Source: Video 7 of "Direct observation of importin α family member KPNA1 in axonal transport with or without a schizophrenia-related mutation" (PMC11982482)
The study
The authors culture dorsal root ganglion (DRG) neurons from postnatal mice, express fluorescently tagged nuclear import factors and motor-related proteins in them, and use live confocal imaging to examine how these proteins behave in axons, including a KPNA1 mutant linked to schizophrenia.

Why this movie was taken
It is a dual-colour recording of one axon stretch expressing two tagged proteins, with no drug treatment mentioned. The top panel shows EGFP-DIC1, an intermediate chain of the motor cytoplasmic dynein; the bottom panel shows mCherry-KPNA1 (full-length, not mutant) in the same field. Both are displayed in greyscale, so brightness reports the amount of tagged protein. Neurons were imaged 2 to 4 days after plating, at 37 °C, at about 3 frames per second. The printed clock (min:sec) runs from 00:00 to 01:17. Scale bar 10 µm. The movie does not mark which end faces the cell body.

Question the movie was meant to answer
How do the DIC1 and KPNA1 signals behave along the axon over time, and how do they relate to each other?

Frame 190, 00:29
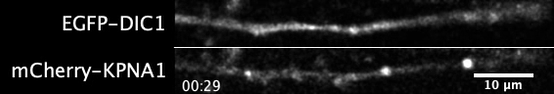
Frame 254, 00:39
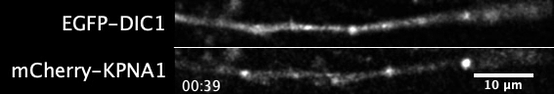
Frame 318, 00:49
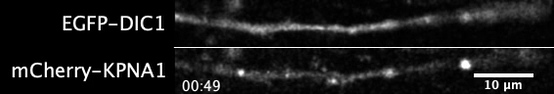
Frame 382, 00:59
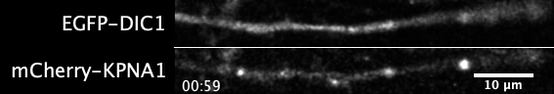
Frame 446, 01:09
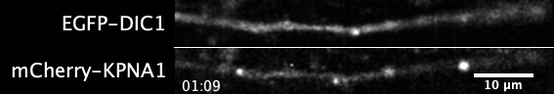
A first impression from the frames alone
Small KPNA1 spots leave one assembly, run out and return to it, as if it were a home station. Seen: at about 00:35 a small KPNA1 spot separates from the inner punctum, runs about 7 µm toward the bend, waits about three seconds, and runs back by about 00:50 at similar speed (near 1.2-1.4 µm/s). A shorter round trip of about 3 µm follows from 01:00 to 01:06. No DIC1 spot follows either trip. Established: such speeds fit microtubule motors, and bidirectional cargo often carries both kinesin and dynein. Inference: the inner punctum may be a docking site or larger organelle that releases and recaptures small KPNA1 carriers. This would be a local shuttle, not one-way delivery to the nucleus, which the background does not anticipate.

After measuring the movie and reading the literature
Import-factor spots briefly leave and revisit a cluster
In one nerve fibre, small spots of the nuclear import factor KPNA1 made two short round trips (7.1 and 2.4 µm) away from and back to a larger KPNA1 cluster; this fits the known back-and-forth travel of such spots, is already drawn in part in the paper's own traces, and does not show that the cluster is a home station.

What is missing comes first. Whether spots return to this punctum more often than chance was not tested, and 2 trips at 1 punctum in 1 axon are too few. No membrane marker or inhibitor was used in this movie, so cause and motor are untested here.

The trips themselves are seen. The movie holds about 249 distinct images over 77 s. A KPNA1 spot separates from the inner punctum at 35.4 s, runs 7.1 µm toward the bend with one pause, stands about 3 s, and is back by about 49 s. Running speeds are 1.3-1.65 µm/s. A 2.4 µm trip follows at 60.5-65.8 s. Both legs of the first trip beat every time-shifted control; in the second, the outward leg alone does not. No DIC1 spot is detected on the paths by a test that finds DIC1's own visible runs; dim dynein would escape it.

The home-station reading stays open but leans unlikely. The punctum itself drifts about 5.6 µm. Any particle that starts there and reverses on a line meets it again (inference). Punctum light falls at departure and rises at return by amounts near the moving spot's, which favours recapture. But the extra light appears only about 3 s before departure and is gone about 4 s after return, as a passing visitor would give, and changes without any visible arrival are almost as large. Against pass-through, no approaching particle of matching brightness is found: a line search hints at one (z=3.4, with a control direction at 2.7), a path search does not. Two other nearby spots turn or stop without visiting the punctum.

One of 5 other movies has a similar loop: in Video 8 a spot starting about 1 µm from a punctum goes about 5 µm away and joins it after about 18 s. With Ciliobrevin D the lines are vertical.

The paper already plots this. Fig. 4C is this axon; its traces include the first round trip and the start of the second, drawn through the punctum from further left. The text reports bidirectional switching, limited DIC1 co-migration and partial Rab7a and lysosome association. Two-way importin movement is known in fungal hyphae.

Best explanation: ordinary bidirectional transport of KPNA1 particles that meet a larger one (about 80%); release and recapture about 15%. Counting returns in many axons, or photoactivating one punctum, would decide it.

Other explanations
1. True release and recapture (docking, or organelle splitting and fusion), about 15%.
For: the punctum loses about 1,600 on departure and gains about 1,900 after return; the spot carries about 1,990 out and 1,260 back. The best approach path from the left scores 13.1, against 36.6 for the outward run.
Against: only 2 trips. The extra light appears about 3 s before departure and vanishes about 4 s after return. Changes with no visible arrival reach about 1,000-1,400 (1,390 at 40 s to 2,760 at 44 s; 2,570 at 56 s to 3,620 at 58 s), with bin errors of 130-510. The punctum moves. Two other spots nearby do not visit it: one approaches from the left over 5-13 s and stops about 8 px short, one turns back on the left at 68-74 s (by eye).
2. Pass-through, as the authors draw it (within the 80%): the line starts left of the punctum at about 29 s, crosses it, turns near the bend, returns past it to x≈279 at about 57 s, then turns out again (coordinates are my reading). A straight-line search gives a lead-in at z=3.4 and a lead-out at z=2.2, but a control direction gives z=2.7. The lead-in path search is no better than 56% of windows. Unresolved.
3. Different particles going out and back, about 5%. The spot is followed through the far-end dwell apart from single weak frames at 41.0 and 44.1 s, but its brightness differs (1,990 against 1,260).
4. Noise, drift or bleed-through: excluded for trip 1 and the return of trip 2.

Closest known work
Nearest: PMC11982482 (source; passages and figures opened): same axon and same trip drawn in Fig. 4C, bidirectional switching reported. Left over as new: only the untested idea that the punctum releases and recaptures spots.
PMC3869923 (passages opened): importin α and β patches move both ways in Aspergillus hyphae, needing microtubules, kinesin-3 and dynein. Same class of motion; a fungus, and no shuttling around one punctum in the passages read.
PMC6333918 (passages opened): axonal RNA granules are static, oscillatory, slow or fast, and associate with and leave Rab5a and Rab7a endosomes. Analogue of rival 1; different cargo.
PMC10662051 (abstract only): dynein-dynactin-BICD2 and kinesin-3 on vesicles suffice for runs, pauses and reversals in vitro.
PMC6890474 (abstract only): RNA granules hitchhike on lysosomes; not importins.

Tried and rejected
Wide-band Viterbi tracking locked onto the steady lower punctum at x≈335; replaced by a narrow shaft band. The first line search left of the punctum was contaminated by it; narrowed and repeated as a path search. A strong 'lead-out' at about 56 s was rejected because the punctum's own drift enters that window. Fixed-box intensity was confounded by drift; replaced by a moving box. In my first draft I compared punctum light only just before and after departure; the earlier bins (26-32 s) show that the extra light had only just appeared, which weakens release and recapture. Not done: counts of chance encounters per punctum. Not possible here: photoactivation, membrane markers or inhibitors on this axon.

